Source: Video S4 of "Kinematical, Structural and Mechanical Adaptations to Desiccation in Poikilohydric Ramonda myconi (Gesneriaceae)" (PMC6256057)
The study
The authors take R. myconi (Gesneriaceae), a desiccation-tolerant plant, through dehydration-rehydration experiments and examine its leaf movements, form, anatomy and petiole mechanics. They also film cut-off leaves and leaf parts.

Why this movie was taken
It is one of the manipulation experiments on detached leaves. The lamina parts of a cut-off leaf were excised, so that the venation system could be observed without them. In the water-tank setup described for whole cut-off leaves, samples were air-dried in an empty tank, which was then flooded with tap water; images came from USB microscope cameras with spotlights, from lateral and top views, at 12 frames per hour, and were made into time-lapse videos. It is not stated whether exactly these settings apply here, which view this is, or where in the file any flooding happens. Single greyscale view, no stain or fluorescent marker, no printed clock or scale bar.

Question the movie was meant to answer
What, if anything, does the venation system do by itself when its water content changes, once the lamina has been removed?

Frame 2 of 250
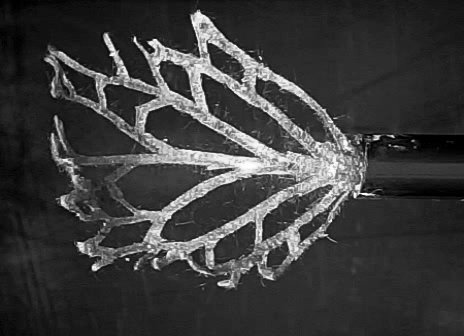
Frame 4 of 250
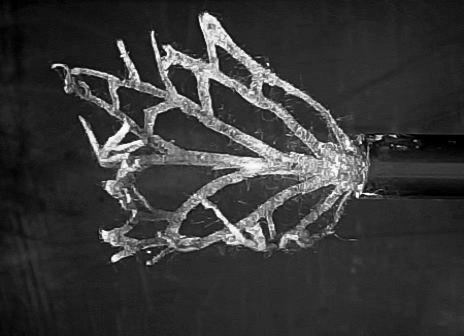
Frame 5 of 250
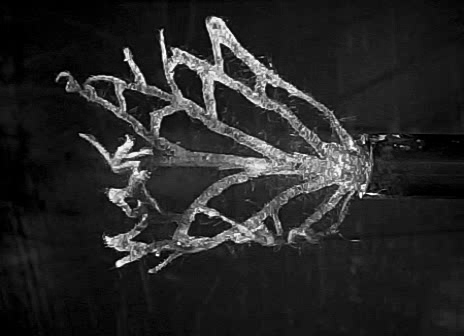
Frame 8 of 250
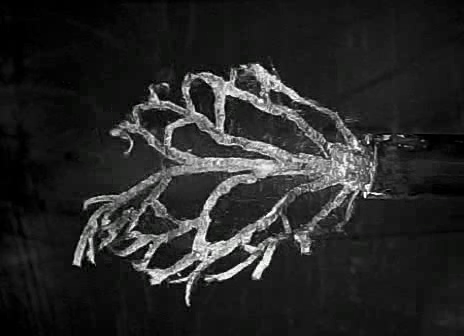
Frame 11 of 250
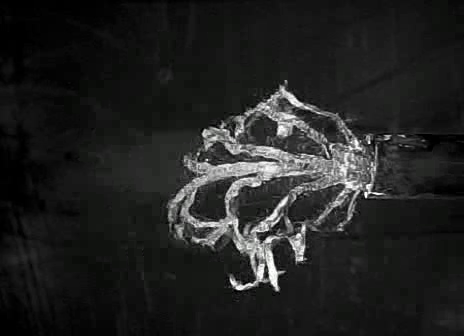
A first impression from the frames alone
Curl reverses direction during what looks like continuous drying. Seen: by frame 4 the distal midrib branches and a marginal strand fold bright and sharp over their neighbours, apparently toward the viewer. By frame 8 they have swung back outward. By frames 11-15 the whole network rolls the other way, with dim tips sliding behind sharper ribs. The opposite half keeps tightening at frame 8, so general rewetting does not explain the reversal. Inference: one face loses water first and the other then shrinks more, giving a transient opposite bend. If the visible face is the lower one with its prominent ribs, the transient is a backward curl before normal inward rolling, but the face is not identified. Twist passed through cross-veins is the main alternative.

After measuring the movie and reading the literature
Drying leaf veins curl one way, then reverse
In the one bare vein skeleton filmed, the tip and one margin first fold towards the camera as it dries, then swing back and roll up the other way, much as whole leaves of this plant often do.

What is missing comes first: there is one skeleton, with no side view, no stated face or viewing direction, no cut cross-veins and no water measurement by face. The movement is seen; its cause is untested, and no calls remained to test more.

A Ramonda leaf stripped of its lamina dries into a tight knot, but not by a single motion. In the first five frames the midrib tip and a strand on the lower margin of the picture fold over the network, in front of the ribs. Over frames 6-8 they swing back out; by 9-15 tips slide behind the ribs and everything rolls up. The lower edge retreats about 60 px, re-extends about 40 px and retreats again; lower-half area falls by half, recovers from 5,647 to 8,911, then falls. The upper half, measured identically, only shrinks, which removes exposure and rewetting as explanations but also confines the reversal to part of the network. The left edge rebounds by only 11 px, no more than the drift, so the midrib-tip reversal rests on the images. A lighting step occurs at frames 4-5, after the fold began.

Whole leaves often do the same. In Video 2 both leaves (2 of 2) bend lower side first: the one showing its ribbed underside folds towards the viewer and later reopens, as the skeleton does; the other folds away and its tip returns, though by only 16 px and briefly. In Video 3, two of three drying cycles of one leaf drop, then curl up; in the third it goes straight up. The first phase is therefore common but not obligatory. That the skeleton shows its lower face is inferred from this match and its rounded ribs.

The source paper already states that initial downward bending is reversed by later shrinkage, and that veins alone move similarly. It explains the first step by turgor-loss drooping and upward petiole bending by a bilayer. Figures 1, 2 and 6 do not show the unclamped skeleton. Left as new is only the detail of the bare veins' early bend, and the possibility that it is not drooping. Opposite bending of two leaves in one picture, and hints of a top view, favour that possibility without proving it.

Deciding test: dry single ribs of known face, both ways up, filmed from the side, with one face sealed. A lower-side first bend in both orientations would exclude sag; its loss on sealing the lower face would support uneven drying.

Overall, this is a vein-level instance of a reported leaf movement, of modest interest.

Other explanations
1) Turgor loss and sagging, then shrinkage curl (about 35% for the early fold). For: the paper calls early bending of whole leaves drooping and petioles are floppiest at 40-50% relative water content; in Video 3 the first phase is downward. Against: in Video 2 two leaves bend in opposite image directions under what looks like one camera (lighting jumps correlate at r=0.90, a check, but two views under shared lights are not excluded). A camera-like dark disc on flooding in the main movie and drifting dust suggest a top view, making a fold towards the viewer go against gravity. The view is inferred, not stated. Sag could instead aid the later roll away. In Video 3 the blade passes vertical, which hanging alone would not give, but only a side projection is seen.
2) Twist passed through cross-veins (about 20% as main cause). For: the fold is one-sided, and midrib tip and margin are linked by cross-veins. Against: both leaves in Video 2 show the same face order. Not separable without cutting cross-veins.
3) Surface water film or knife damage pulling thin cut strands together (about 10%). For: fresh cuts, thin ends fold first. Against: uncut laminae of whole leaves also bend first one way, then the other.
4) Lighting, focus, splice or slip (under 3%): same-measure upper-half control, continuous motion.
5) Brief rewetting (under 3%): the upper half tightens while the lower half reopens.

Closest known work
Nearest, opened: PMC6256057 (source). Same: downward bend then reversal in whole leaves, 'similar' motion in veins. Left as new: only the frame-level description that one bare skeleton reverses in its midrib tip and one side, and the untested idea that the first step is not drooping.
PMC6833318 (opened, keyword passages only): Selaginella stems curl by adaxial-abaxial gradients; passages found do not mention a reversal.
PMC11313876 (opened, keyword search, no match): pine-cone movement sequences.
PMC5792897 and PMC6965169 (openings of abstracts only): Monophyllaea posture on drying; Selaginella wall-stiffness gradients.
Transient opposite bending of a sheet drying faster on one face is general mechanics from established knowledge; six searches returned no paper on it, which is weak evidence of absence.

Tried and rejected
Lighting or splice at frames 4-5: a real step, but the fold precedes it and the return follows smoothly. Whole-frame drift: too small for the 40 px lower-edge rebound. General rewetting: the upper half tightens throughout. Universal reversal: rejected (upper half; Video 3 cycle 3). Video 5 as a control: clamped flat, uninformative. A last look at the flooding frames of Video 2 to settle viewing direction was refused because all 40 calls were used; nothing further could be run for this revision.

